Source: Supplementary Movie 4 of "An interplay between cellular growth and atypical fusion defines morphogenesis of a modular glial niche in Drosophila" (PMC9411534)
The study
The authors examine how cortex glia (CG), which enwrap neural stem cells in the Drosophila larval central nervous system, grow and build their network. How CG cycle was debated: mitosis, or DNA replication without division (endoreplication).

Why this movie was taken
It is part of the live imaging of CG nuclei used to characterise their cell cycle. Whole larval brains were dissected and kept in culture medium; per the methods, movies were made on the ventral side of the ventral nerve cord by confocal microscopy. Two markers are expressed in CG: Lamin::GFP (green), marking the nuclear envelope, and Hist::RFP (magenta), a tagged histone marking DNA. Three panels of the same field: merge (left), Lamin::GFP alone in grey (middle), Hist::RFP alone in grey (right). The printed clock runs from 0 to 99 min over 100 frames, about 1 min per frame if evenly spaced. Larval age and scale are not given for this movie.

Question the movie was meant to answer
How do the nuclear envelope and the DNA of CG nuclei behave over time, and what does this say about how these cells cycle?

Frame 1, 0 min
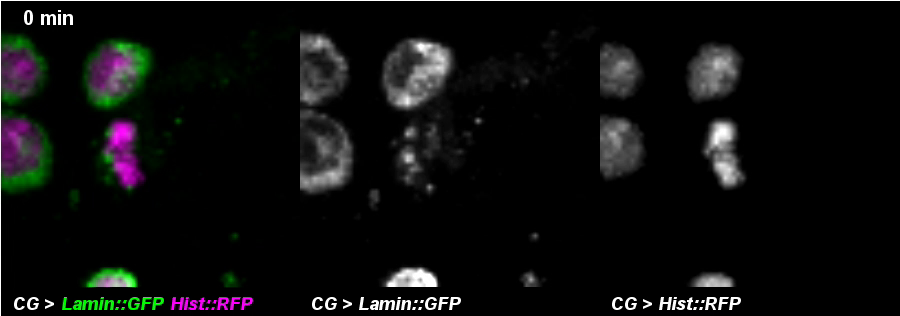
Cortex glia are large cells that wrap the neural stem cells (neuroblasts) and their progeny in the larval nerve cord, and their membranes form the chambers of the stem cell niche. As the niche expands, the glia add membrane and also nuclei; blocking their division by string knockdown lowered glial numbers but did not stop chambers forming (PMC5754201), so growth and division can be uncoupled. Endoreplication would copy DNA inside an intact nucleus, whereas mitosis requires the chromosomes to condense, the lamina to come apart and the sister chromatids to separate. Lamin::GFP reports the state of the lamina and Hist::RFP that of the chromatin; neither shows the cell membrane, so these markers can establish nuclear division but not cytokinesis.

One glial nucleus is already in mitosis. Its chromatin is compacted into a short, uneven bar, much brighter for Hist::RFP than its neighbours, and its Lamin::GFP rim has been replaced by scattered puncta. This fits late prometaphase or metaphase, with the chromosomes gathering at a plate seen edge-on; mitotic kinases such as Cdk1 are known to drive lamina disassembly. A dying nucleus could also show dense chromatin and a broken lamina, so orderly segregation will be the test. The surrounding nuclei are in interphase, with continuous lamin rims around diffuse chromatin, so the glia are not all at the same cell cycle stage.

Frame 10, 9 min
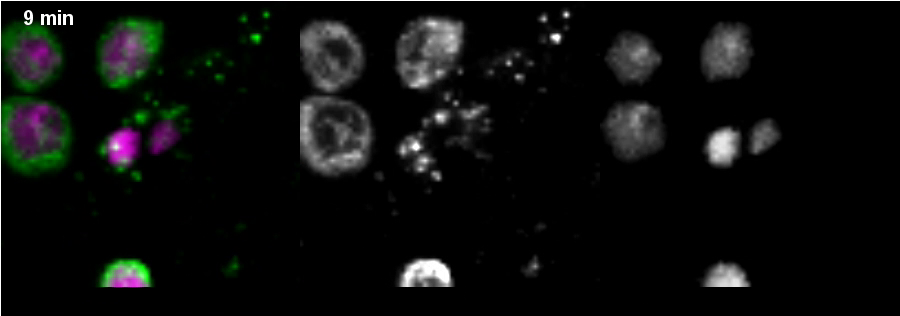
The glial nucleus enters anaphase, showing that this cortex glial cell is dividing its genome by mitosis rather than only endoreplicating. The Hist::RFP plate holds through 4 min, opens into two masses by 6 min, and by 8 to 9 min these are separated by a clear gap, having moved apart roughly perpendicular to the plate. This orderly split makes death an unlikely explanation. The abrupt switch is what would be expected if APC/C triggered separase to cut the cohesin joining sister chromatids, letting the spindle pull them apart, though neither is labelled here.

One chromatin mass is dimmer and smaller, probably because the spindle is tilted and that set lies partly out of the focal plane; unequal segregation cannot be excluded. Lamin::GFP puncta become brighter around the masses, but no continuous rim has formed, so lamina reassembly lags behind segregation. Other puncta brighten farther away, of uncertain origin. Neighbouring nuclei stay in interphase.

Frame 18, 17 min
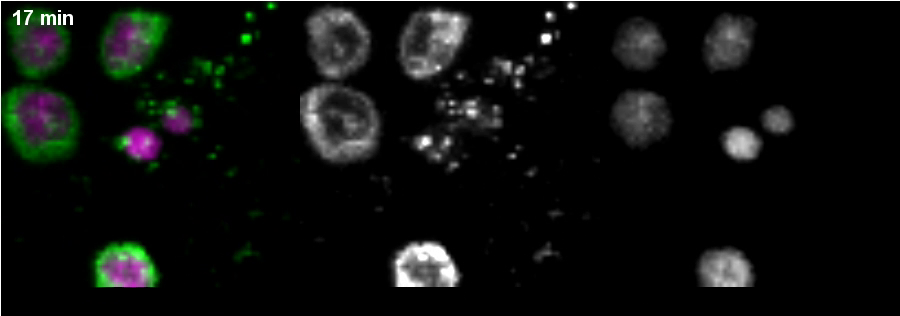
The dividing glial cell has finished pulling its chromosomes apart and moved into telophase, but its daughters have not yet rebuilt a lamina. The two Hist::RFP masses no longer separate: their spacing stays nearly constant from 9 to 17 min, while the line joining them turns slightly. Each rounds up from an irregular or elongated mass into a compact ball, mostly by 14 min. The brighter one dims by about a sixth, but the interphase nuclei dim almost as much, so this is not evidence of early decondensation. Both remain much smaller than the interphase nuclei.

Lamin::GFP puncta rearrange beside the daughters, with diffuse signal near the dimmer one, yet neither gains a closed rim about 11 min after the split. Falling Cdk1 activity and lamin dephosphorylation are known to permit reassembly, so this is probably a slow step in nuclear rebuilding. In larval neuroblasts, by contrast, a lamina persists through mitosis and the envelope reseals about 3 min after anaphase onset (PMC8491657). The persistent puncta may be lamin-rich membrane remnants or aggregates. The other glial nuclei keep their rims, and none visibly follows into mitosis.

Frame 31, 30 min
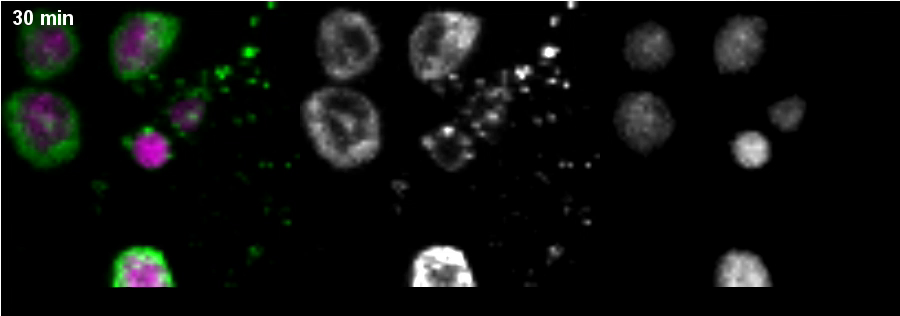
The two daughter glial genomes are now being enclosed in new lamina, so this mitosis is producing two separate nuclei. Around the brighter daughter, Lamin::GFP puncta give way to a faint partial arc by about 24 min, and by 28 to 30 min a thin, nearly complete rim surrounds its chromatin, still studded with bright foci. The dimmer daughter gains only a patchy outline, which may reflect its position in the focal plane.

Reassembly therefore becomes visible roughly 18 to 24 min after the chromosomes split, much more slowly than segregation. Probably, phosphatases first allow membranes and lamins to return to chromatin, then nuclear import supplies more lamin; the foci could be reservoirs or leftover aggregates.

The brighter daughter's chromatin stays small and compact, so enclosure precedes obvious nuclear expansion. The daughters also move slightly farther apart, mostly by 24 min, perhaps through late spindle elongation or tissue movement. Neighbouring nuclei remain in interphase.

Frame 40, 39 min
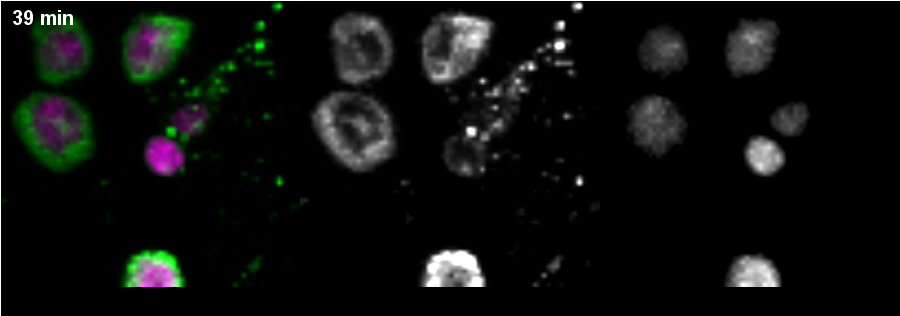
The brighter daughter is consolidating its new lamina, moving from a patchwork toward a more even envelope. At 30 to 34 min its thin Lamin::GFP rim is still studded with foci; by 36 to 39 min most have gone from its edge, leaving a smoother, faint outline and one prominent focus on the side facing its sister. Probably, lamin from these deposits is spreading into the network, although they could also detach or leave the focal plane. The rim remains much weaker than in interphase neighbours, so lamina assembly seems unfinished.

The nucleus has begun to expand slowly inside this envelope: its Hist::RFP section is about a quarter larger than at 17 min, against a tenth at most in the neighbours. Renewed nuclear import and membrane supply would explain this, though neither is labelled. The chromatin is still bright and compact, so about 33 min after the split it does not yet resemble an interphase nucleus. The dimmer daughter keeps only a patchy outline.

The daughters now sit slightly closer, partly reversing their earlier separation; that makes nuclear repositioning or tissue movement more likely than lasting spindle elongation. No neighbour enters mitosis.

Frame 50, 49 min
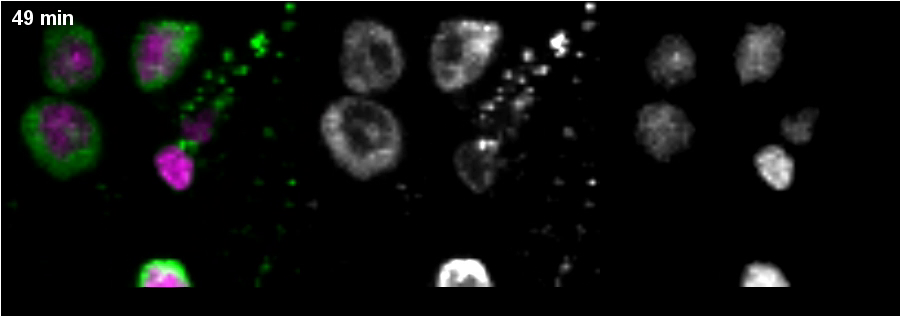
The brighter daughter is beginning to reorganise its chromatin inside the new envelope, a probable step toward interphase. Its Hist::RFP signal, fairly even and round at 39 min, becomes patchy by about 44 to 49 min, with dimmer gaps between bright domains. This would fit uneven decondensation, perhaps with nucleoli re-forming, though no nucleolar marker is present. From about 46 min the nucleus also elongates and tapers away from its sister, and the thin Lamin::GFP rim follows this outline. A still sparse lamina may make the nucleus easy to deform, but rotation or a shifted focal plane could give the same shape.

Lamina growth has slowed or stalled: the rim is no brighter, and lamin-rich foci persist between the sisters, so the earlier idea that they feed the envelope gains no support. The dimmer daughter becomes fainter and more irregular, and its state remains unclear. Both daughters shift along with the interphase neighbours, indicating tissue drift rather than active separation.

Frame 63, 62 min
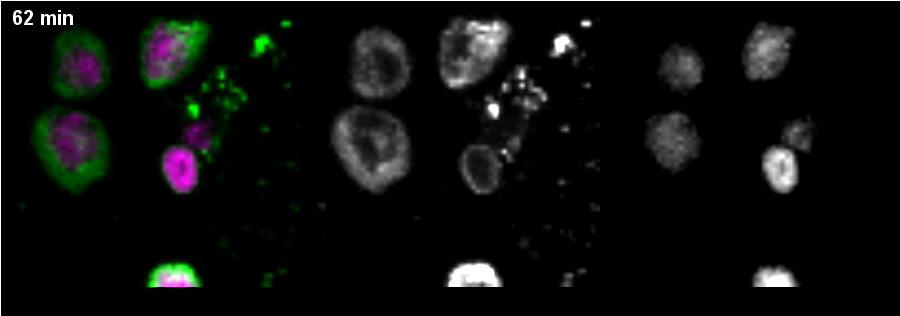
The brighter daughter glial nucleus is completing a continuous lamina, so the stall noted at 49 min was only a pause. Its Lamin::GFP outline is thin and patchy at 49 to 51 min, evens out from about 53 min, and by 60 to 62 min forms a distinct closed rim, close to that of the faintest interphase neighbour but well below the others. The taper is lost, leaving a smooth oval that is still elongated. The nucleus keeps growing: its chromatin section is now almost half as large again as at 17 min, while no neighbour has grown.

The large lamin-rich focus leaves the rim at about 53 to 56 min, meets a second body, and passes across the near side of the dimmer daughter as one compact body. It therefore does not simply dissolve into the envelope; soluble lamin arriving by nuclear import is a more likely source, though unseen here.

By 62 min the Hist::RFP signal surrounds a dimmer centre, perhaps a re-forming nucleolus. The chromatin is no dimmer than before despite the larger section, so return to interphase is incomplete nearly an hour after the split. The dimmer daughter still lacks a clear rim, and the sisters have begun to draw together.

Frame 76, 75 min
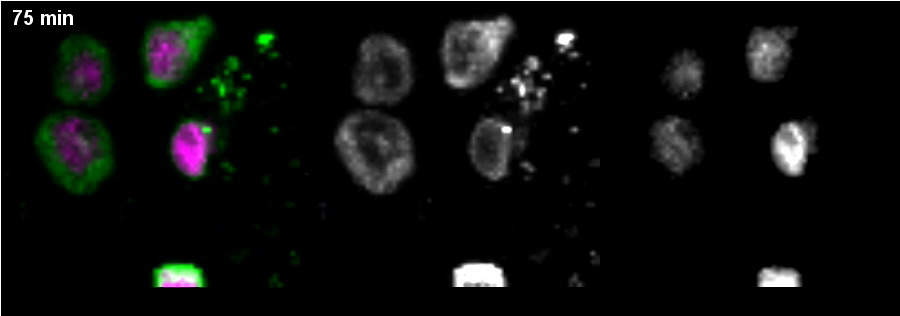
The two daughter nuclei are being brought back together: the brighter one moves against, or partly over, its sister. At 62 to 68 min they touch at one end, but by 71 to 75 min they lie side by side, with the dimmer Hist::RFP signal reduced to a crescent along the brighter nucleus's flattened flank. Interphase neighbours barely shift, so this is local repositioning rather than the earlier tissue drift. Microtubule-based nuclear movement or a rotation of the pair in depth could explain it. Such closeness would suit sisters sharing one cytoplasm, but without a membrane marker it cannot show that cytokinesis failed, and nothing shows the nuclei fusing.

The brighter daughter also thickens its lamina to interphase strength. Its closed Lamin::GFP rim gains roughly a third between 66 and 69 min, then holds, overtaking the faintest neighbour and matching another, while the nucleus enlarges slightly. Continued lamin import would explain this, but its Hist::RFP brightens too, so a better-centred optical section may contribute. The dim chromatin centre is not stable, weakening the nucleolus reading.

The lamin-rich body beyond the dimmer daughter separates into two at 63 to 66 min. One part crosses the dimmer chromatin and settles on the brighter nucleus's edge by 69 to 70 min; the other moves away. Lamin-rich material therefore returns to the nucleus without visibly dissolving.

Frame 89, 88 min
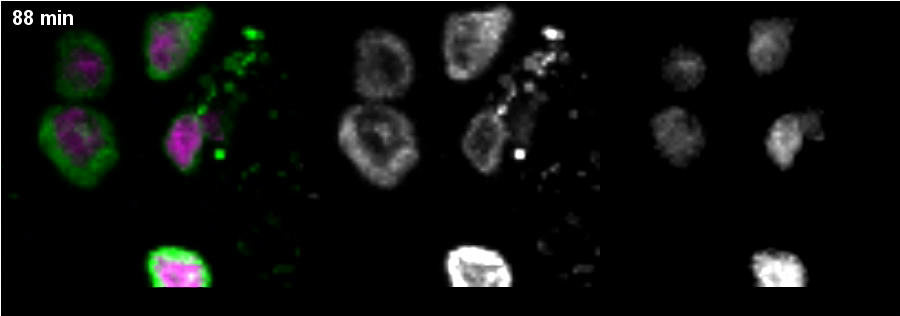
The brighter daughter glial nucleus holds a mature-looking lamina, while the loosening of its chromatin is less certain. Its Hist::RFP signal falls by nearly a third from 75 to 88 min, but it had climbed almost as much since 49 min, and two of the three measured neighbours dim by about a fifth over the same interval. Much of the fall is therefore probably a focal shift or bleaching, with decondensation at most a part; the chromatin section does not enlarge further. Its Lamin::GFP rim stays closed and keeps its strength, within the range of the interphase nuclei.

The dimmer sister re-emerges beside one end from about 79 min, with faint Hist::RFP and diffuse Lamin::GFP but no resolved rim. The pair therefore remains two nuclei, and their earlier closeness was probably overlap in depth rather than fusion.

The lamin focus stays on the brighter nucleus through 87 min, sliding along the edge that faces the sister. At 88 min it is gone and a compact body lies off that flank; whether this is the same one is uncertain. A second focus reaches the end of the nucleus near the sister at 88 min. Neighbours stay in interphase, drifting slightly with the tissue.

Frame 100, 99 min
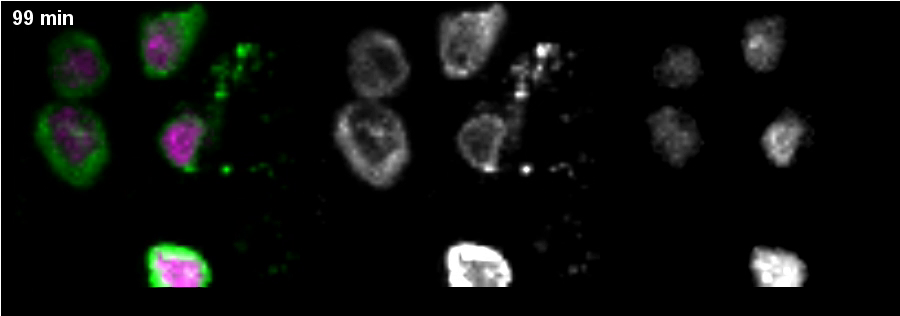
The brighter daughter glial nucleus now has a stable envelope around partly relaxed chromatin, about 93 min after the split. It broadens from a narrow oval at 88 min to a D shape by 92 to 95 min, flattest beside its sister, with a continuous Lamin::GFP rim. Crowding by the sister could flatten that side, though a shifted optical section could too. Relative to the interphase nuclei, its Hist::RFP has fallen by about a quarter since 10 to 17 min while its section has grown by more than half, which suggests gradual decondensation. It is still brighter than most neighbours, so interphase recovery looks incomplete.

Lamin remains unevenly distributed. A lamin-rich patch develops at one end of the rim from about 90 min, and the compact body off its flank stays separate. At the opposite end, the focus resting on the rim gives way to a broader, dimmer thickening at 92 to 95 min, which could be lamin joining the envelope; a bright focus just outside that end at 97 min leaves movement in depth equally possible.

The sister's Hist::RFP almost vanishes by 99 min, leaving elongated, diffuse Lamin::GFP. Lamin without chromatin would fit a plane grazing the sister's envelope as it leaves focus, so it may well have a lamina, but its fate is unresolved. No neighbour divides. The sequence shows that this cortex glial cell underwent mitosis; it does not exclude endoreplication in others or show whether cytokinesis followed.

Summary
Cortex glia wrap neural stem cells and add membrane and nuclei as the niche grows. Here one glial nucleus divides by mitosis while its visible neighbours stay in interphase. At 0 min its chromatin is condensed near a metaphase plate and its lamina is reduced to puncta. The chromatin splits between about 4 and 6 min, the two masses are clearly apart by 9 min, and they round up by 17 min. Rebuilding is far slower. A thin lamin outline surrounds the brighter daughter by 28 to 30 min, becomes a distinct closed rim by 60 to 62 min, and reaches interphase strength by about 69 min. This nucleus also expands, its chromatin section growing by about 45% between 17 and 62 min and little after 75 min, while neighbours do not grow. Its Hist::RFP brightness rises and falls partly with that of the neighbours, so decondensation is best judged over the whole movie: relative to them it falls by about a quarter. The sisters overlap around 71 to 75 min, then reappear as two nuclei. The dimmer sister never shows a resolved rim; by 99 min its chromatin is almost lost and diffuse lamin remains, probably because the plane grazes its envelope. Falling Cdk1 activity, phosphatases and nuclear import probably drive recovery, but none is labelled.

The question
The movie partly answers the question. It shows clearly that a cortex glial nucleus can divide by mitosis: condensed chromatin with a dispersed lamina at 0 min, separation at 6 to 9 min, two compact masses at 17 min, and a lamina rebuilt around one daughter between 28 and 69 min. Endoreplication alone cannot produce this sequence. Lamina breakdown was already under way at the start, so its onset was missed, and the second daughter's envelope is unresolved. One event gives no mitotic frequency, and unchanged neighbours over 99 min do not exclude endoreplication. Other movies of the study suggest that glial divisions vary: chromatin segregates into two similar round masses in Movie 3, but in Movie 2 two masses separate and then appear to merge into one body. Without a membrane marker, neither cytokinesis nor a multinucleate outcome can be judged here. Elsewhere, blocking cortex glial division lowered glial numbers but left chamber formation intact (PMC5754201).

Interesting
First, the lamina returns slowly: the first outline appears about 18 to 24 min after the split and a clear closed rim about 55 min after. Larval neuroblasts keep a lamina through mitosis, reseal their envelopes about 3 min after anaphase onset and reach stable nuclear size by about 8 min (PMC8491657). The glial nucleus instead disperses its lamina widely and keeps growing for about an hour. Lamin supply or import may limit rebuilding, though overexpressed Lamin::GFP or culture could slow it. Confidence is moderate. Endogenously tagged lamin with import and membrane reporters, imaged in depth, would test this.

Second, lamin-rich bodies persist, join, separate and travel between the daughters. One leaves the rim at 53 to 56 min, and one part of it probably returns by 70 min. Only at 92 to 95 min does a focus on the rim seem to spread into it, and that could be movement in depth. They could be membrane remnants, aggregates or lamin stores. Their persistence is clear, but their origin and the identity of individual bodies are uncertain. Photoconvertible lamin with membrane markers could reveal whether they feed the envelope.

Third, neighbouring glial nuclei do not enter mitosis with this one, whereas in Movie 5 two condensed chromatin masses divide side by side at nearly the same time. Separate cytoplasms here, or local cell cycle control within a shared one, could explain the difference. The asynchrony is clear in this field, but its cause is a guess. Membrane labelling, cytoplasmic photoactivation and FUCCI reporters could distinguish these.

